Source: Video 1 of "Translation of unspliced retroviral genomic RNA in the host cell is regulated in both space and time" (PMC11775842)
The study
The authors image single full-length RNAs of murine leukemia virus (MLV) together with the Gag protein made from them, in living and fixed mouse NIH3T3 fibroblasts, to study viral translation.

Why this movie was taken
It is part of the live imaging used to measure translation kinetics on individual RNAs. Cells stably express MCP-RFP, which binds MS2 repeats in the viral RNA (red), and scFv-GFP, which binds SunTag repeats in Gag (green; both nascent and finished Gag can appear as spots). The virus is MLV-ΔNC, whose Gag lacks the RNA-binding nucleocapsid domain, so that red-green overlap should not reflect virus assembly. No drug is mentioned. Zoomed view, maximum intensity projection, spinning disk confocal: red channel on top, green channel below, same region. The circle marks the spot whose green intensity was quantified. One stack every 10 s, z-step 0.6 µm; printed clock 0 to 140 s. No scale bar.

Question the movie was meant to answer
How does the green signal at a single viral RNA behave over time?

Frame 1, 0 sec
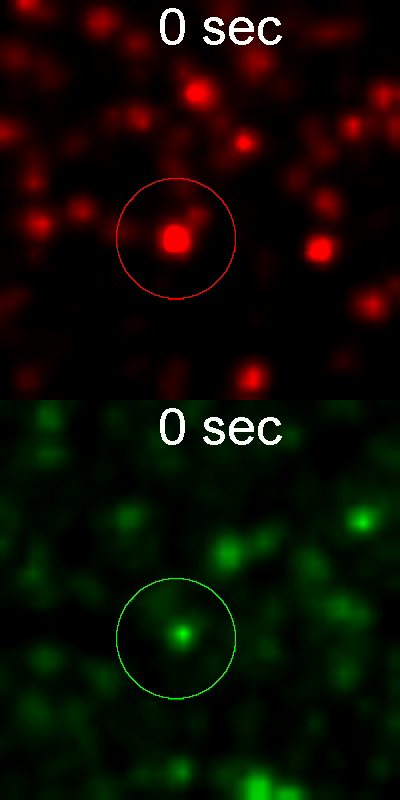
In this mouse fibroblast, host ribosomes read full-length MLV RNA as an mRNA for Gag. The same RNA species can also be packaged as the viral genome. MCP-RFP sits on the MS2 repeats and reports where each RNA is. scFv-GFP binds SunTag epitopes as they emerge from the ribosome, so an RNA carrying several ribosomes should gather several labelled nascent chains into one spot. Initiation adds chains, and termination releases finished Gag, which stays labelled and can itself appear as a spot. Because this Gag lacks nucleocapsid, its main RNA-binding domain, overlap is less likely to mean assembly. The movie asks whether the Gag signal on one RNA holds, rises or falls over 140 s. At 3 to 5 codons per second, measured on SunTag reporters in human cells (PMC4889334), a ribosome would cover about 420 to 700 codons in that time, probably less than a full passage over a gag lengthened by the SunTag repeats.

At the start, the circled RNA is among the strongest MCP-RFP spots and has a compact scFv-GFP focus almost on top of it, slightly offset. It is probably being translated, though one frame cannot exclude a finished Gag passing by. A faint second RNA touches it on the side toward which the Gag is offset, so the Gag could belong to either. Several other strong RNAs have little Gag signal, while a few, including one near the lower edge, have a bright Gag focus close by, so the two labels are not simply copies of each other.

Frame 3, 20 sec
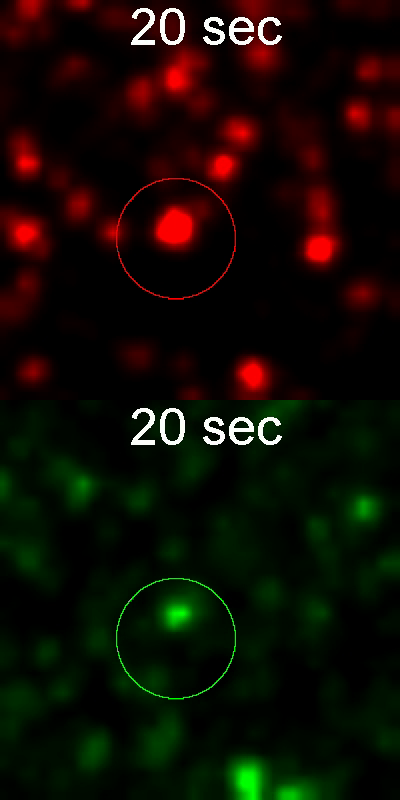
The circled RNA probably remains engaged in translation, because its Gag signal stays with it as it moves. Between 0 and 20 s the RNA drifts slightly and the scFv-GFP focus shifts the same way, whereas several Gag foci elsewhere vanish or move off. A finished Gag passing by chance is therefore less likely, though the gap between the labels has widened. That could reflect flexible nascent chains, or movement between the two exposures.

The Gag focus is dim and spread at 10 s, then compact and bright again at 20 s. Ten seconds is short for losing and rebuilding a set of nascent chains, so this is probably motion or focus rather than ribosomes stopping and restarting. The MCP-RFP spot enlarges, perhaps as the faint second RNA overlaps it.

The RNA near the lower edge also keeps strong Gag signal beside it, so the circled RNA may not be the only one being translated here. Another bright, nearly stationary RNA has little, so RNAs appear to differ in translation.

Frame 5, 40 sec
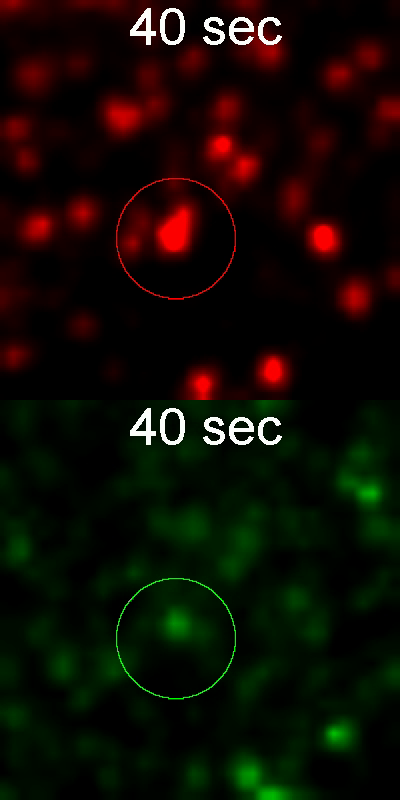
The circled RNA probably still carries nascent Gag, but perhaps fewer chains than at 20 s. Its scFv-GFP focus weakens at 30 s and again at 40 s while staying with the nearly stationary RNA, and the gap between the labels narrows, supporting a physical link. If ribosomes are finishing and releasing Gag faster than new ones initiate, the signal would fall in this way. The loss is not yet secure, because the focus dimmed and recovered once before and the Gag foci near the lower edge also weaken by 40 s, so bleaching or focus may contribute.

The strong MCP-RFP signal persists, so loss of the RNA does not explain the dimming. Its spot becomes compact at 30 s and then elongates, fitting a second RNA passing close by better than stable pairing.

The lower-edge RNA moves away from the bright Gag beside it, so that Gag was probably not being made on this RNA.

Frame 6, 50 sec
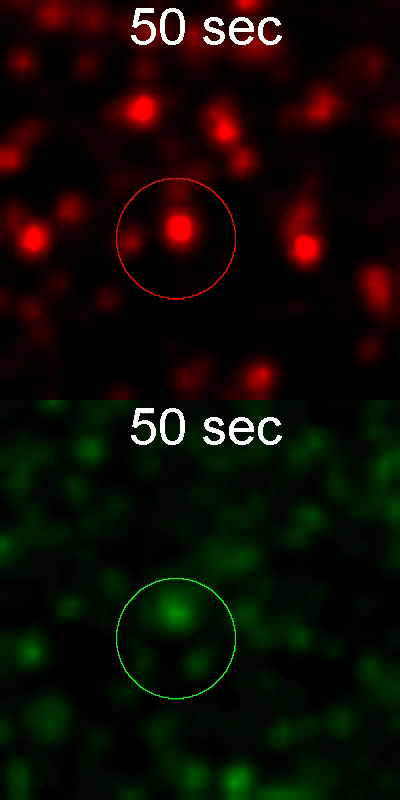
The circled RNA probably still has ribosomes making Gag, and the loss of nascent chains suggested by 40 s has not continued. Its scFv-GFP focus is about as bright at 50 s as at 40 s, and somewhat broader. Meanwhile the other bright Gag foci, both near the lower edge and farther off, dim or vanish together, so a focal shift probably lowers Gag signal generally here, and part of the dimming since 20 s may not be ribosome loss. Roughly balanced initiation and release would hold the circled signal like this, but one 10 s step is too short to show a steady state.

The gap between RNA and Gag widens again, so the narrowing at 40 s was weaker evidence for a physical link than I suggested; the labels' repeated proximity is better evidence. The Gag now bulges toward a faint MCP-RFP spot just beyond the main RNA, so some of it could belong to a second RNA.

The main MCP-RFP spot becomes compact again, favouring a transient neighbour or motion during imaging over stable pairing. The bright RNA to its right, which has shifted, still has little Gag, so RNA abundance alone does not set the translation signal.

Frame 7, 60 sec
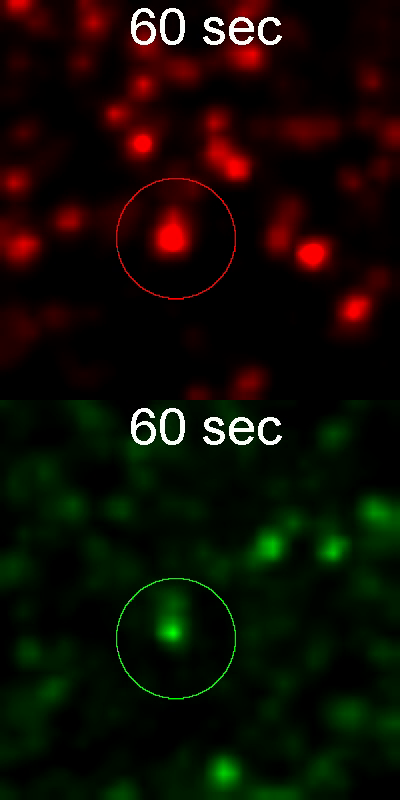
The circled RNA probably remains in translation, and its set of nascent Gag chains has not run down. By 60 s its scFv-GFP focus is compact and brighter at its peak, and lies almost on top of the MCP-RFP spot. The faint tail on the focus extends the same way as the RNA spot's new taper, as expected if RNA and nascent chains move together during the stack or form an extended polysome; a nearby second RNA and Gag could look similar.

The brightening need not mean new initiation. The signal summed around the focus rises by roughly 40%, so tighter gathering of the same chains is not enough to explain it, but Gag foci elsewhere brighten in the same 10 s, so a return to better focus may be. Recovery makes bleaching a poor explanation for the dimming at 30 to 40 s, and favours motion or focus over a lasting loss of ribosomes.

Bright Gag foci newly seen elsewhere mostly lack a strong matching RNA, so they are probably finished proteins moving into view. The circled focus is no more than modestly brighter than these, which suggests that it holds only one or a few full chains. The bright RNA to the right still has little Gag.

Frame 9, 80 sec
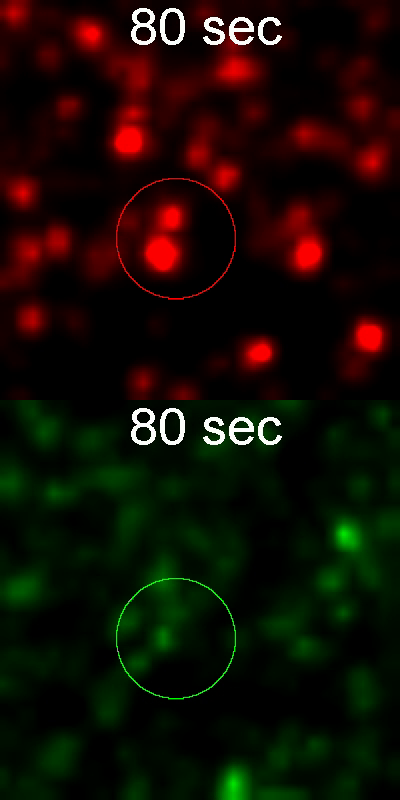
The circled RNA may be losing its nascent Gag. Its scFv-GFP focus is about a quarter weaker at 70 s, and by 80 s it peaks at less than half its 60 s brightness, a faint remnant still above most of the cytoplasmic background. Bright MCP-RFP signal rules out loss of the RNA, and a Gag focus near the lower edge stays bright, so general bleaching is unlikely. If few ribosomes were present and finished one after another without replacement, the signal could fall in this way over 20 s. A finished Gag leaving the RNA, or local motion blurring the chains, would look similar. At 10 s the peak fell as low and then recovered, although a broad halo of Gag remained then and is weaker now, so lasting translational shutoff is not established.

The MCP-RFP spot enlarges at 70 s and resolves into two RNAs at 80 s, with the faint Gag between them. This makes a second RNA a better explanation for the 60 s taper than the extended polysome I suggested, and leaves it less certain which RNA carried the Gag. Their separation could be movement in or out of overlap, and need not be a dimer coming apart.

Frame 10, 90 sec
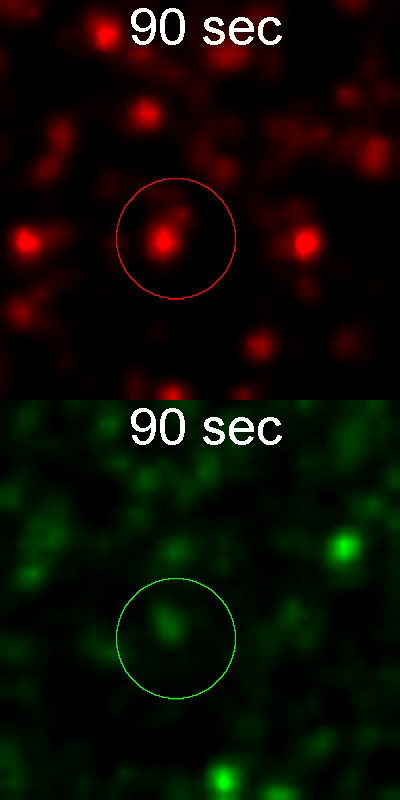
The circled RNA probably keeps a small amount of nascent Gag, but its translation signal has not rebuilt. At 90 s the scFv-GFP focus is broader than the 80 s remnant but still dim, well below its 60 to 70 s level. The main RNA and this residual Gag shift in the same direction by a similar amount, keeping nearly the same offset. That favours a few chains still tethered to the RNA over unrelated background, although one shared step could be coincidence.

Weak signal in two successive frames makes a one-frame flicker less likely, while two Gag foci elsewhere stay bright, arguing against general bleaching. Release of several finished Gags with little replacement would fit, but the dimming at 30 to 50 s also lasted this long and then reversed. The MCP-RFP signal of the circled RNA is also at its weakest so far, and fewer RNAs are visible around it, so a small focal shift may lower both labels here.

The second RNA is now only a faint shoulder on the main one, with the Gag lying between them, so its source remains ambiguous. The change from two distinct spots back to partial overlap fits a mobile neighbour better than a dimer coming apart, though the same focal shift could have dimmed it.

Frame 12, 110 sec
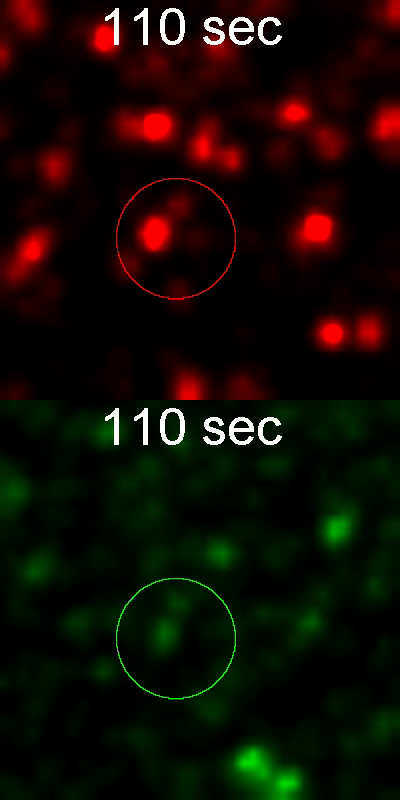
The circled RNA probably now carries few nascent Gag chains, if any. Its scFv-GFP signal nearly fades into background at 100 s and returns only as a weak focus at 110 s. It has now stayed low for four frames (80 to 110 s), longer and deeper than the earlier dip, so ribosomes leaving without enough replacement is more plausible than a brief blur. A finished Gag moving away around 80 s would still look similar.

The RNA itself persists, with stronger MCP-RFP signal, and Gag foci near the lower edge remain bright, so neither RNA loss nor general bleaching explains the low signal.

The shared motion I cited at 90 s now counts for less, because the RNA and residual Gag shift differently by 110 s and their offset changes. The faint second RNA is separate again, with equally faint Gag beside it. Both RNAs might hold a chain or two, but these signals are close to background. The 10 s uptick at 110 s is too small to show renewed initiation.

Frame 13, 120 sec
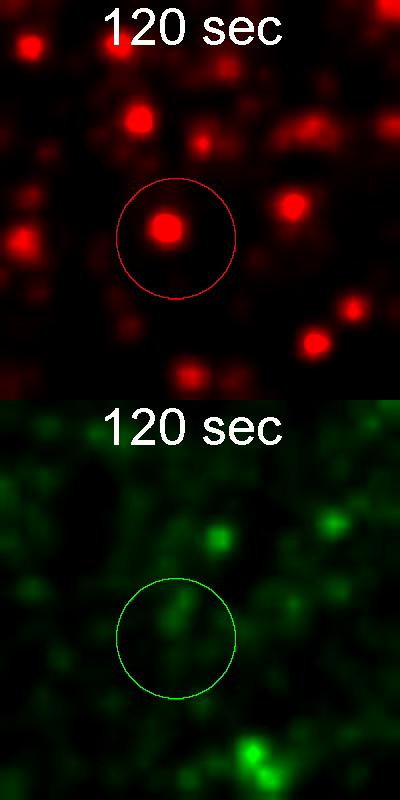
The circled RNA still shows no rebuilding of its nascent Gag, so the slight uptick at 110 s was probably not renewed initiation. By 120 s its scFv-GFP signal is a faint, elongated smear to one side of the RNA, making a fifth low frame since 80 s, while the paired Gag foci near the lower edge stay bright. A pause in initiation after the earlier ribosomes finished would fit. Ribosomes that had loaded recently could still be missed, because each must translate SunTag repeats before scFv-GFP can bind.

MCP-RFP shows the RNA intact as one rounded spot. The faint second RNA is no longer separate: it may overlap the main one or have left, yet weak Gag remains near its former position, so the residue is hard to assign to either RNA.

The bright RNA to the right moves closer to the circled one, and a faint Gag spot shifts in the same direction. It may carry a chain or so, though this signal is also near background.

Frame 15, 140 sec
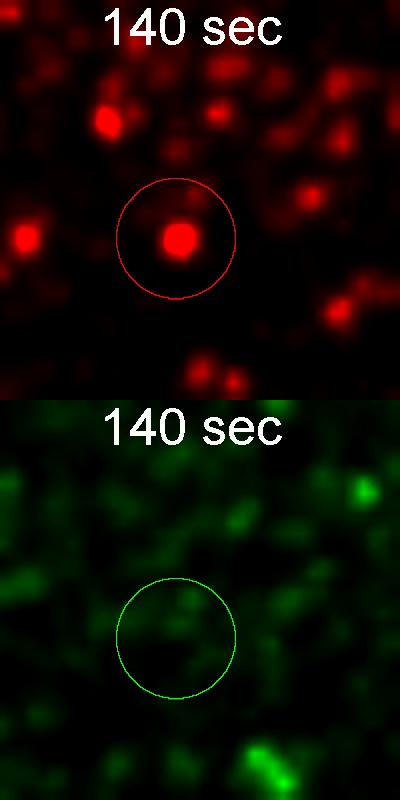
The circled RNA ends the movie intact but with almost no detectable nascent Gag. Its scFv-GFP signal is only a faint haze at 130 and 140 s, making seven low frames since 80 s, while MCP-RFP remains strong and the lower-edge Gag pair stays bright. A minute without recovery fits an RNA that has stopped recruiting ribosomes after the earlier ones finished, perhaps temporarily: SunTag-tagged mRNAs in human cells switch translation off and often restart (PMC4889334). The signal fell in stages from 60 to 100 s rather than in one step. That would fit a few ribosomes finishing in turn, but its brightness before the fall was similar to that of Gag foci without an RNA, so one or two chains, partly blurred by motion, could give the same trace. A finished Gag leaving remains possible, and one trace cannot show whether translation would restart.

The second RNA reappears distinctly at 130 s and is faint at 140 s. A weak Gag spot lies on it both times and shifts with it, so some residue I could not assign at 120 s probably belongs there. Because the earlier Gag also usually lay on that side of the main RNA, part of it may have belonged to the second RNA too. The RNA to the right moves away from its faint Gag, weakening my suggestion that it carried a chain.

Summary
Host ribosomes translate full-length MLV RNA into Gag. MCP-RFP marks the RNA, and scFv-GFP labels SunTag epitopes on nascent and finished Gag, so a Gag focus that stays with an RNA suggests translation. The circled RNA starts with a compact Gag focus beside it. That focus spreads at 10 s, recovers at 20 s, weakens from 30 to 50 s and brightens at 60 s. Gag foci elsewhere also dim by 50 s and brighten at 60 s, so motion or focus probably explains much of this early variation. From 60 s the focus declines in stages, by about a quarter at 70 s and more than half at 80 s, reaches background at 100 s, and stays low through 140 s with only a weak rise at 110 s. The RNA persists throughout, and Gag foci near the lower edge stay bright late in the movie, arguing against RNA loss or general bleaching. The RNA therefore probably lost its nascent Gag without replacing it for about a minute. A second RNA, a faint shoulder at 0 s, distinct at 80 and 130 s and faint at 90, 110 and 140 s, complicates the assignment.

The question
The Gag signal at the circled RNA fluctuates for about 70 s, then declines over 60 to 100 s and does not recover by 140 s. The movie answers the descriptive question fairly clearly: compare 0, 20, 60 and 70 s with 80 to 140 s. It answers the translational question only partly. Ribosome completion without sufficient new initiation fits well, and such pauses are known and often reversible on SunTag reporters in human cells (PMC4889334), but a finished Gag leaving, or Gag belonging to the second RNA, could look similar. Without a drug control or single-Gag calibration, ribosome number and elongation rate cannot be read from this trace, and one RNA cannot show whether such a loss is typical or reversible.

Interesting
The Gag signal falls over about 40 s, and even at its brightest it is similar to Gag foci that have no RNA. This could mean only one or a few nascent chains, finishing in turn. Confidence is low to moderate, because each step is comparable to the earlier fluctuations. Faster imaging, calibration against single Gag molecules, and comparison of harringtonine run-off with puromycin release would test it.

A second RNA signal recurs beside the circled RNA, as a faint shoulder at 0 s, an elongation at 40 s and separately at 80, 110, 130 and 140 s. The Gag usually lies on its side of the main RNA, and a weak Gag spot sits on it at 130 and 140 s. It could be loosely tethered or confined to the same region, or different RNAs could pass by. Confidence is low. Two-colour RNA tagging, with dimerization-site mutants, could distinguish these.

Gag foci persist near the lower edge, usually as a pair, although the neighbouring RNA moves away. They could be finished Gag clustered or held at membrane, since Gag lacking nucleocapsid can still have membrane-binding and capsid domains. Persistence is fairly sure, identity is not. Membrane markers, a myristoylation mutant and puromycin would test this.

